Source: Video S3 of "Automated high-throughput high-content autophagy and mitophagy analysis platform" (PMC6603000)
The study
The authors put a pH-sensitive fluorescent reporter, Rosella, into the AAVS1 locus of human induced pluripotent stem (iPS) cells and build automated image analysis to count and classify autophagy and mitophagy structures.

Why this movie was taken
It is part of the basic description of autophagy in living reporter cells. It is a close-up of one area of a wider movie (Video S1) of the healthy-control Rosella-LC3 line; no drug treatment is mentioned. LC3 is fused to DsRed (red) and pHluorin (green). pHluorin is quenched in acidic surroundings and DsRed is not, so red plus green (yellow) marks non-acidic LC3 structures and red alone marks acidic ones, after fusion with lysosomes. Single panel, one confocal plane, spinning disk microscope. The printed clock, with channels named mRFP1.2 and EGFP, runs from 0 to about 1 h 14 min; playback is 25 fps and the frame interval is not stated. Scale bar 5 µm.

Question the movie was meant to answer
How do LC3-labelled structures behave over time in living iPS cells, in position, number and colour?

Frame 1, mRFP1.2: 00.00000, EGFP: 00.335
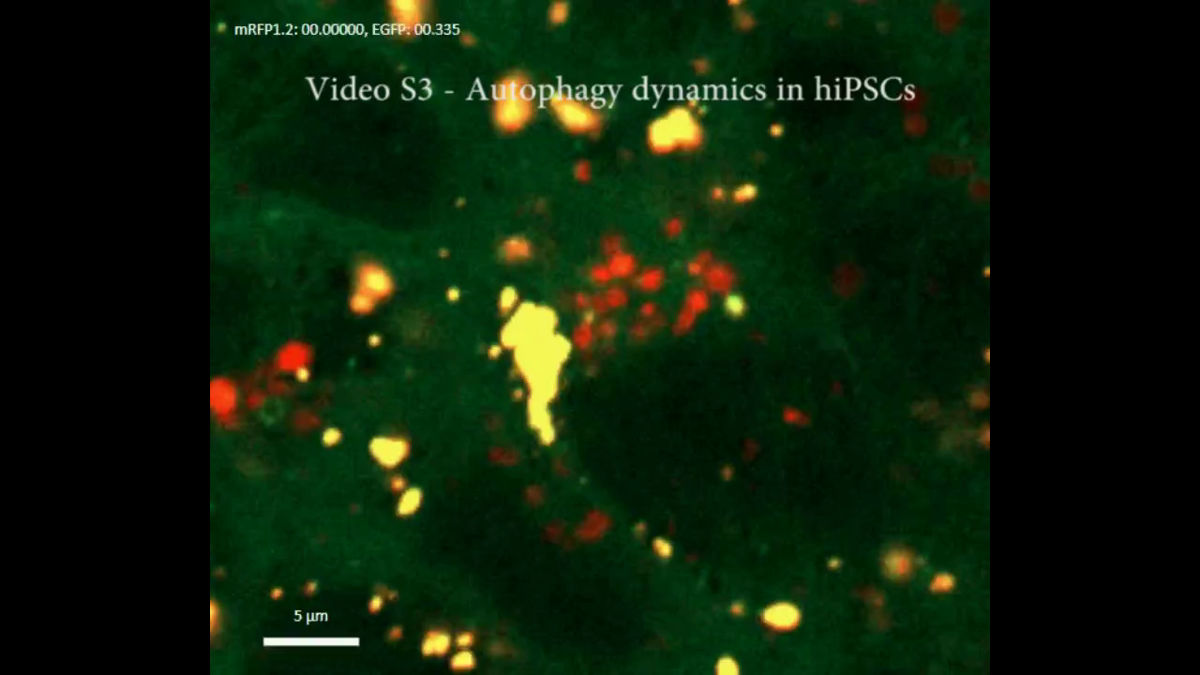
These human iPS cells, packed together in a colony, are running basal autophagy, with no drug reported to be driving it. Normally, cytosolic LC3 is attached to lipid on a growing phagophore, which closes around cargo as an autophagosome and then fuses with lysosomes. The Rosella tag reports that last step: pHluorin goes dark in acid while DsRed persists, so losing pHluorin marks an autolysosome. The movie asks how these structures move, change in number and acidify over about 74 minutes.

Every stage of acidity is already present. Dim, diffuse pHluorin fills the cytoplasm, as expected of unconjugated LC3, around darker ovals that are probably nuclei. Scattered puncta, many about 0.5–1 µm across, carry both signals and so are not yet acidic; some have weaker pHluorin and may be partly acidified, or may be overlapping structures. DsRed-only autolysosomes cluster beside one presumed nucleus, consistent with the gathering of lysosomes near the microtubule-organizing centre known from other cells (PMC8414588). A second DsRed-only group lies at the far left, and beside it a dim pHluorin ring about 1.3 µm across could be an autophagosome in cross-section; the authors label a similar ring that way in their companion 3D movie. Next to the perinuclear autolysosomes lies a non-acidic LC3 mass about 7 µm long, too large for a typical single autophagosome. Its lobed outline suggests packed vesicles, though an LC3 aggregate is possible, and saturation hides its interior. One frame cannot show flux.

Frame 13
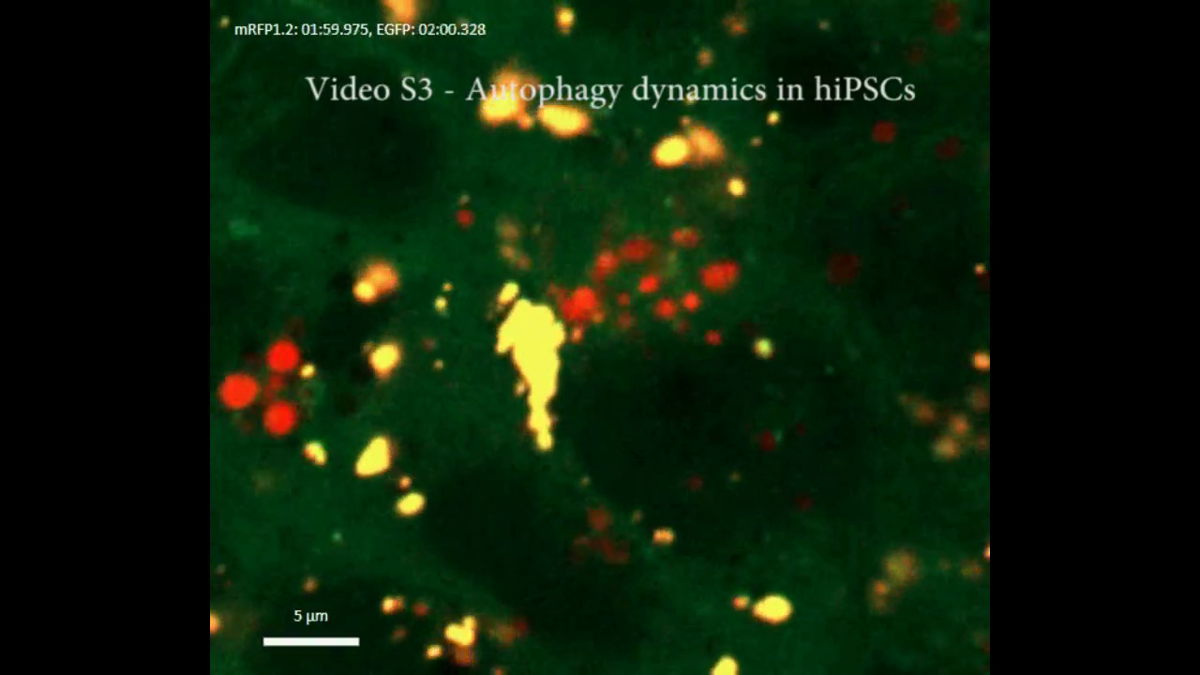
The autolysosomes are being shuffled rather than visibly made. Over two minutes, the DsRed-only bodies beside the nucleus change neighbours within 15–30 s yet remain a group, probably because short motor-driven runs on microtubules are offset by tethering near the organizing centre. Some crowd against the large LC3 mass, which keeps its place, outline and pHluorin signal, so there is no sign of it acidifying. Its stability suits an aggregate or a tightly tethered cluster better than freely moving vesicles.

A small pHluorin-rich punctum travels about 2.5 µm along the nuclear border without acidifying. Farther from the nucleus, a two-lobed non-acidic body resolves into two, the outer one weaker in pHluorin; neighbours parting or fission would look the same here.

A third large autolysosome joins the two at the far left, and a non-acidic body brightens from a blur with both signals rising together. Both probably entered the confocal plane, so neither counts as new formation. No structure can be followed from pHluorin-positive to DsRed-only.

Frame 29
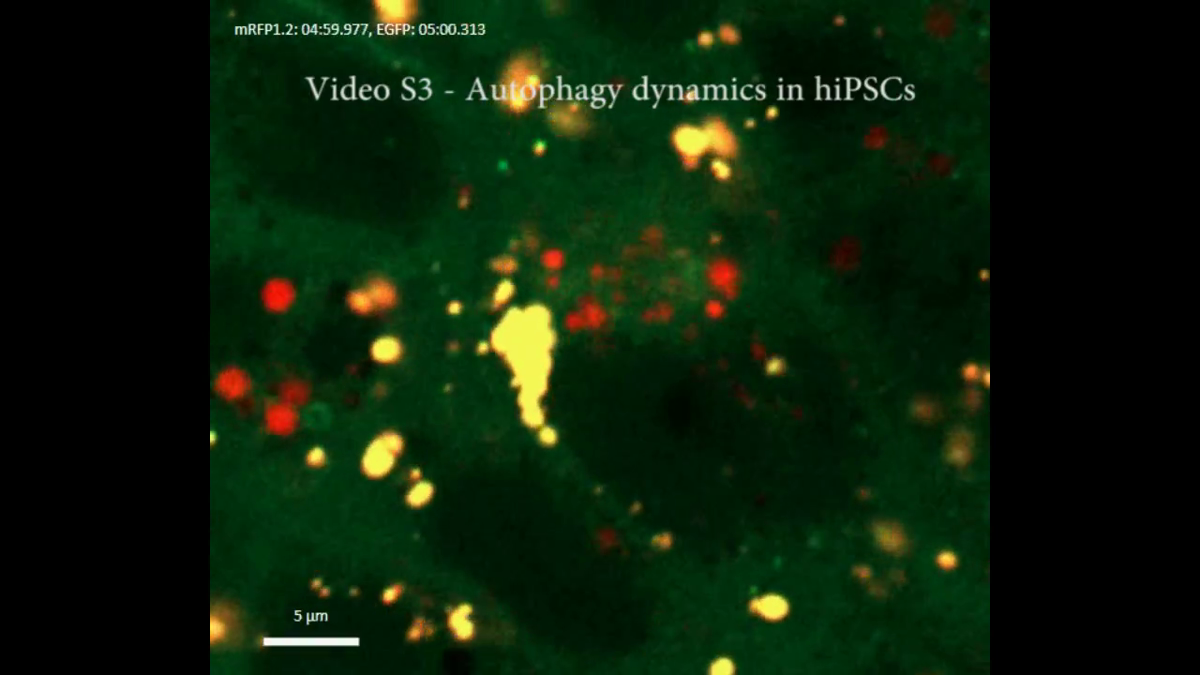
A candidate autophagosome is persisting here rather than newly forming, and no acidification is yet convincing. The dim pHluorin ring beside the far-left autolysosomes, about 1.4 µm across, has been there since the first frame; it comes and goes from about 2:45 and is clear at 4:00 and 5:00. LC3 on a membrane around cargo would look like this, and the little DsRed matches the cytosolic LC3 pool it would draw on. LC3 on a single-membrane vesicle is also possible. Its brief absences fit a small body crossing the focal plane better than repeated assembly.

One large autolysosome leaves that group, is gone by 4 min, and a similar one appears about 3 µm away by 5 min, so it probably left the plane and returned. The perinuclear autolysosomes also dim, which need not mean turnover.

The large LC3 mass stays non-acidic, but its tail now ends in a distinct bead, favouring packed vesicles over the solid aggregate I considered. The two-lobed body turns more DsRed-weighted, but its outer lobe did so earlier and recovered, suggesting focus rather than acid. The 0.34 s channel delay can falsely split fast puncta.

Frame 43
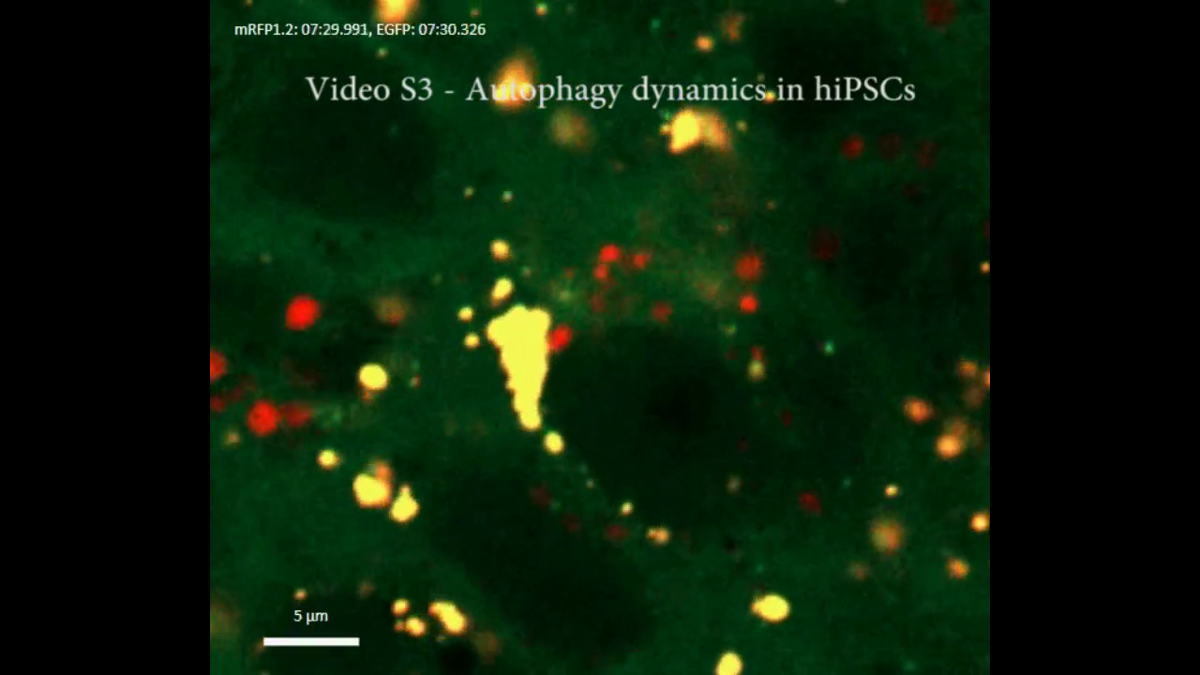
The candidate autophagosome loses its clear ring again without visibly maturing into an autolysosome. Its pHluorin ring is sharp until about 5:15 and no longer clear at 5:30; later only a blurred pHluorin patch lies near that site, and no DsRed-only body replaces it. It has blurred and returned before, so it probably tilted or left the plane, though LC3 removal or rupture is possible.

The large LC3 mass remains non-acidic, and the bead at its tail now sits clearly apart, further favouring packed vesicles. A DsRed-only autolysosome moves about 1.5 µm to its edge and touches it. That could be tethering before fusion, but no pHluorin loss shows, and saturation could hide a small one.

Lower left, two LC3 bodies seem to merge into one outline, then show two parts again by 7:30, arguing for contact or overlap rather than lasting fusion. Above them, a body first turns more DsRed-weighted, then loses both signals, fitting a focus change better than acidification.

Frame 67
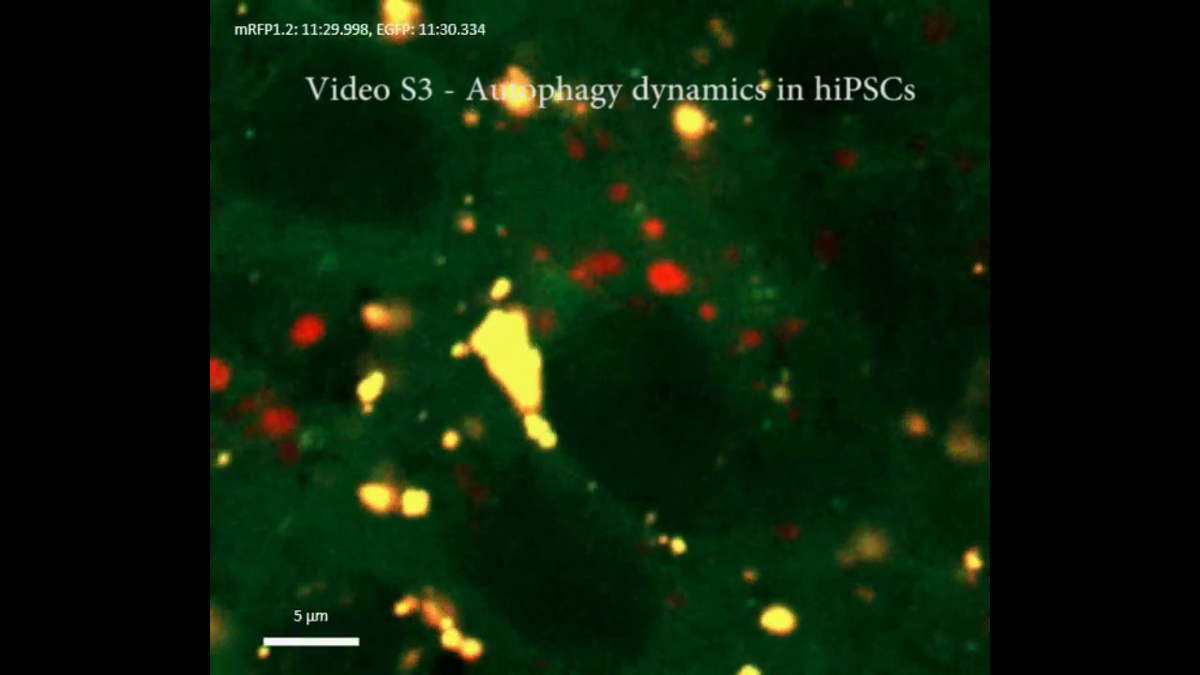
The candidate autophagosome has probably survived rather than ruptured. A pHluorin ring of similar size returns beside the far-left autolysosomes by 8:15, is sharp at 8:30 and 9:30, then blurs to a patch. If it is the same ring, it left the plane and returned, so LC3 removal or rupture, which I allowed earlier, is now less likely. It stays non-acidic beside a DsRed-only autolysosome, so proximity has not led to visible fusion.

The autolysosome touching the large LC3 mass stays at least a minute, then only a dimmer DsRed body lies near that edge. The mass keeps its pHluorin but leans and narrows, and its tail bead rejoins it, as a deformable vesicle cluster would.

Above the nucleus, small autolysosomes regroup repeatedly, and a DsRed-only body about 2 µm long appears by 11:30. Lysosome–lysosome fusion could make it, but so could tight crowding or entry into the plane. The lower-left lobe gains and loses pHluorin reversibly, again favouring focus over acidification.

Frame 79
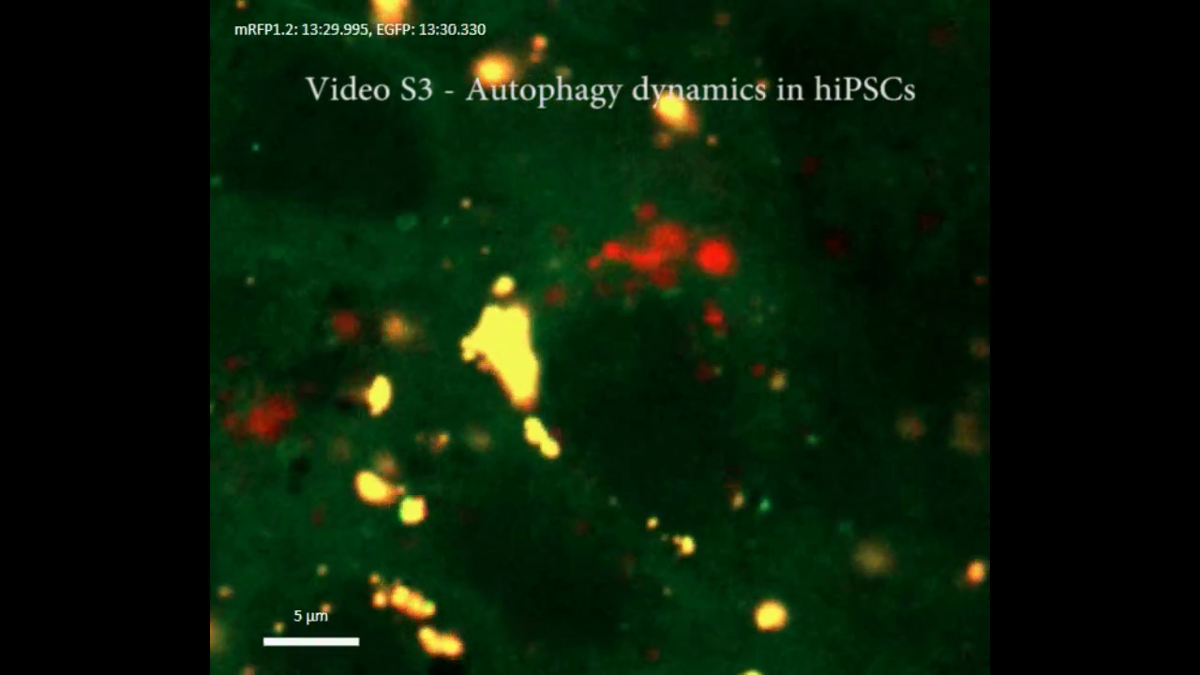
The perinuclear autolysosomes are gathering, and nothing yet requires them to be fusing. Scattered DsRed-only bodies above the nucleus draw together by about 12:15, then pack into a nearly continuous group by 13:30. More of them are in view, so some probably entered the plane. Net transport toward the organizing centre, perhaps by dynein, would explain this. The body about 2 µm across that I thought might be a lysosome–lysosome fusion is still single at 12:00, dims at 12:15 and is a bright round body about 1.8 µm across from 12:30, if it is the same one. A large autolysosome, however it arose, fits this better than passing crowding, although the merged outlines around it still deserve caution.

The large LC3 mass stays non-acidic but sheds its two-lobed tail, which is separated by a clear gap at 13:15 and 13:30. Small beads at its opposite edge also shift and press inward. Repeated parting and rejoining fits loosely tethered vesicles.

A faint, slightly hollow pHluorin patch, about 1.2 µm across, appears above and to the left of the mass at 12:30, beside a neighbour's nucleus, and persists. It is a second candidate autophagosome, though it may simply have come into focus. No body is seen to acidify.

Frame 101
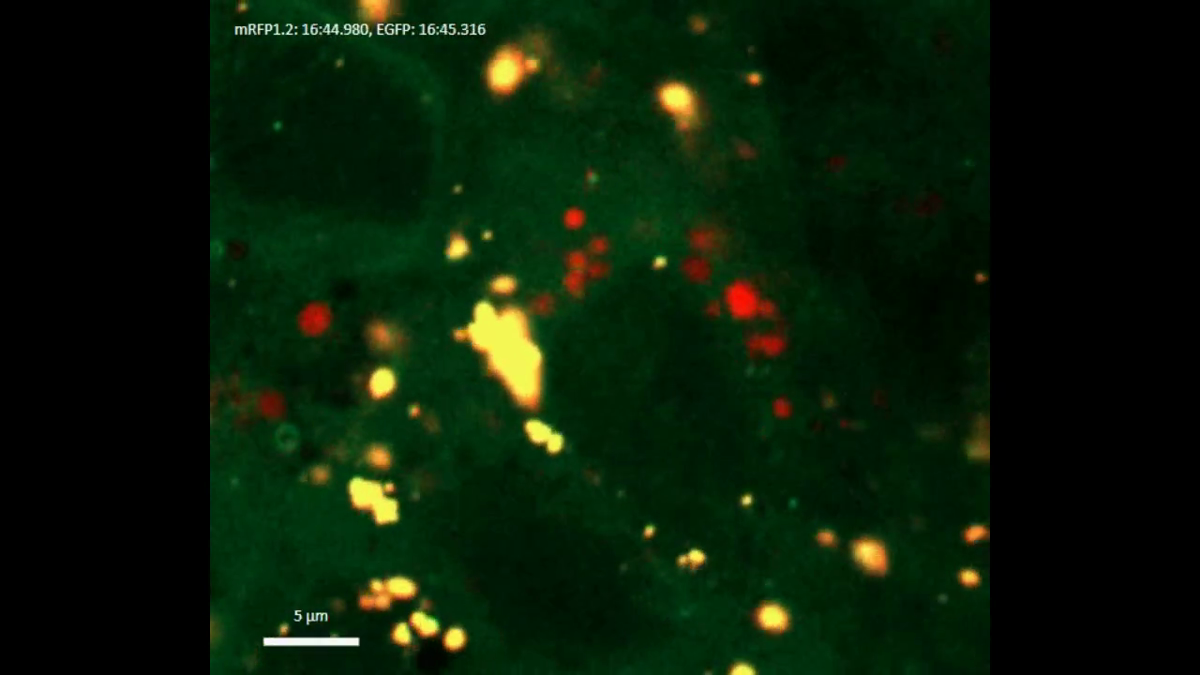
The perinuclear autolysosomes disperse along the nuclear border, so the gathering I read as net transport toward the organizing centre was only temporary. The packed group loosens by 14:00 into an arc, and by 16:45 it forms two groups with centres about 8.5 µm apart. The brightest body has shifted several micrometres around the nucleus. Motors pulling both ways along microtubules could do this, as could two separating centrosomes. The nucleus itself is also changing: diffuse pHluorin inside its oval rises from about 0.45 to 0.6 of the cytoplasmic level, mostly after 15:45, while two neighbouring nuclei do not change. A leakier nuclear envelope in prophase would explain that, but so would this nucleus tilting in the plane.

The lower-left LC3 chains also open into separate non-acidic beads, an example of vesicles that cluster without fusing. The large mass narrows, while its two-lobed tail stays detached.

The far-left pHluorin ring is back by 14:00 and remains at 16:45. If it is the one present at the start, it has stayed non-acidic for over 16 min, making a stalled autophagosome or an LC3-coated single-membrane vesicle worth considering. The second candidate moves about 2 µm and is lost by 15:15 without a DsRed-only successor, so it probably left the plane.

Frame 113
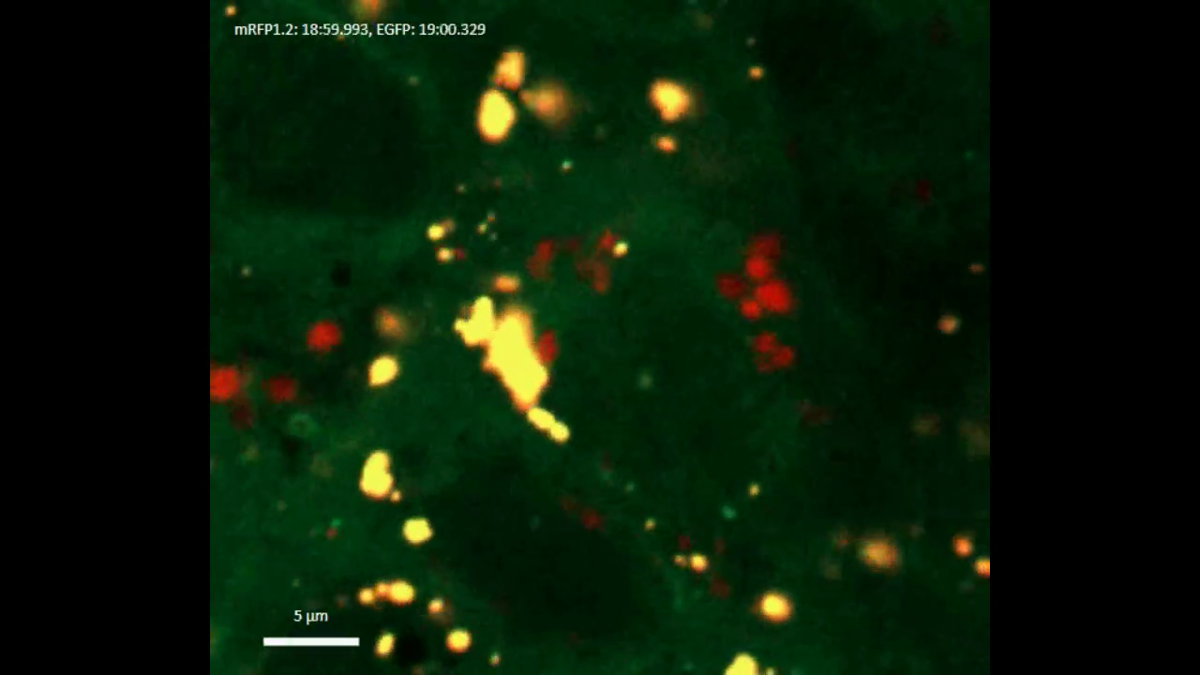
The central nucleus is losing its separation from the cytoplasm while autolysosomes and non-acidic LC3 bodies meet beside it without visible fusion. Diffuse pHluorin inside the oval climbs to about 0.7 of the cytoplasmic level by 19:00, against about 0.5 in two neighbouring nuclei, so cytosolic LC3 is probably entering a nucleus whose envelope is becoming leaky. The two DsRed-only groups stay on opposite sides of it, the one nearer the large LC3 mass thinning. Entry into mitosis would join these changes, although no chromosomes are yet distinct.

At the upper nuclear border, a small punctum carrying both signals and the DsRed-only group close the gap between them, touch by about 18:45 and remain together at 19:00, with pHluorin still bright. Another autolysosome presses against the nuclear side of the large LC3 mass from 17:15–17:30 onward. This may be tethering without SNARE-driven fusion, or chance crowding; overlap within the optical section could also mimic contact.

The large mass opens a cleft between its upper lobe and main body by 17:30, while its detached tail comes back against its lower end. At lower left, a joined pair separates to about 3.5 µm, both parts still non-acidic.

The far-left pHluorin ring persists. If it is the same structure, it has avoided acidification for about 19 minutes.

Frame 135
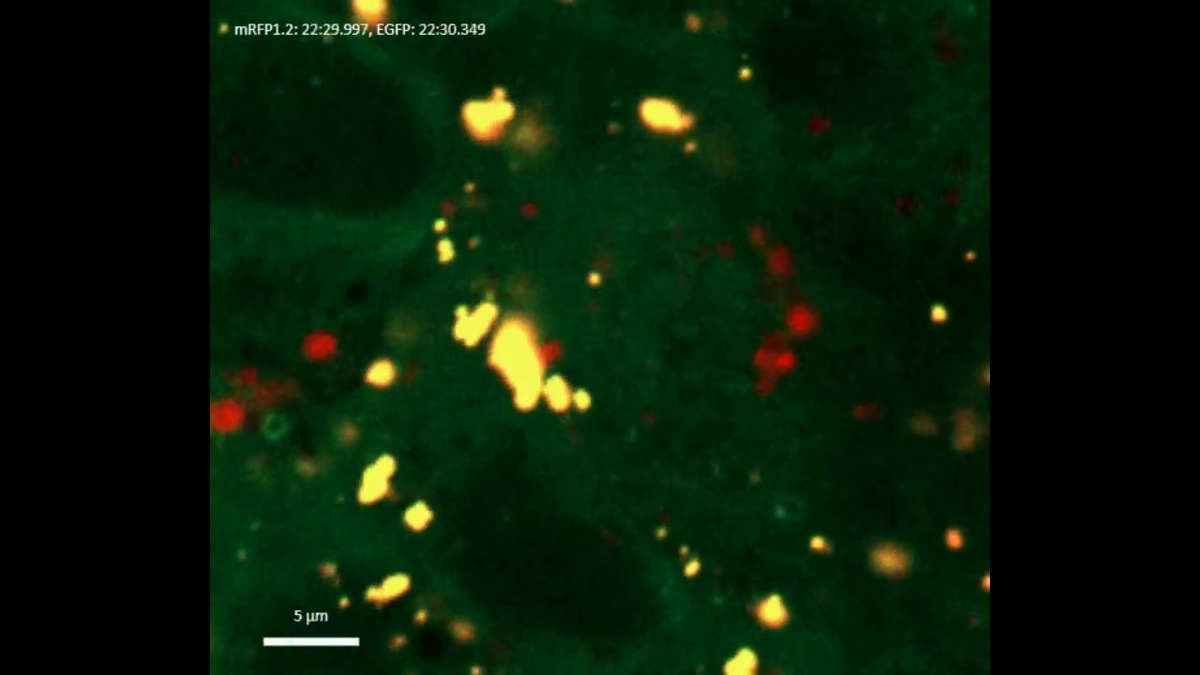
The central cell is probably breaking down its nuclear envelope as it enters mitosis. Diffuse pHluorin where the nucleus lay reaches about 0.85 of the cytoplasmic level by 22:15 and the oval's outline disappears, while two neighbouring nuclei stay near 0.5. A general focus change would have blurred those too. Free mixing of cytosolic LC3 with the nuclear contents is what an open mitosis would produce.

Contact between acidic and non-acidic LC3 bodies proves reversible, which argues that the meetings seen so far were docking or crowding rather than fusion. The punctum carrying both signals parts from its DsRed-only neighbours by 20:00, meets a DsRed-only body again at 21:30–21:45, then sits largely alone at 22:30 with pHluorin still bright. The autolysosome on the nuclear side of the large LC3 mass is gone from 20:15 to 21:00; one is back there at 21:30, again without visible pHluorin loss.

Above that mass, a body with both signals becomes DsRed-weighted around 20:00 and only DsRed remains there by 21:30. This resembles acidification, but autolysosomes move in as it changes and a faint blur with both signals returns, so overlap and focus are more likely.

The mass separates fully from its upper lobe, further supporting packed vesicles. The far-left pHluorin ring is still non-acidic after 22 minutes if it is the same structure.

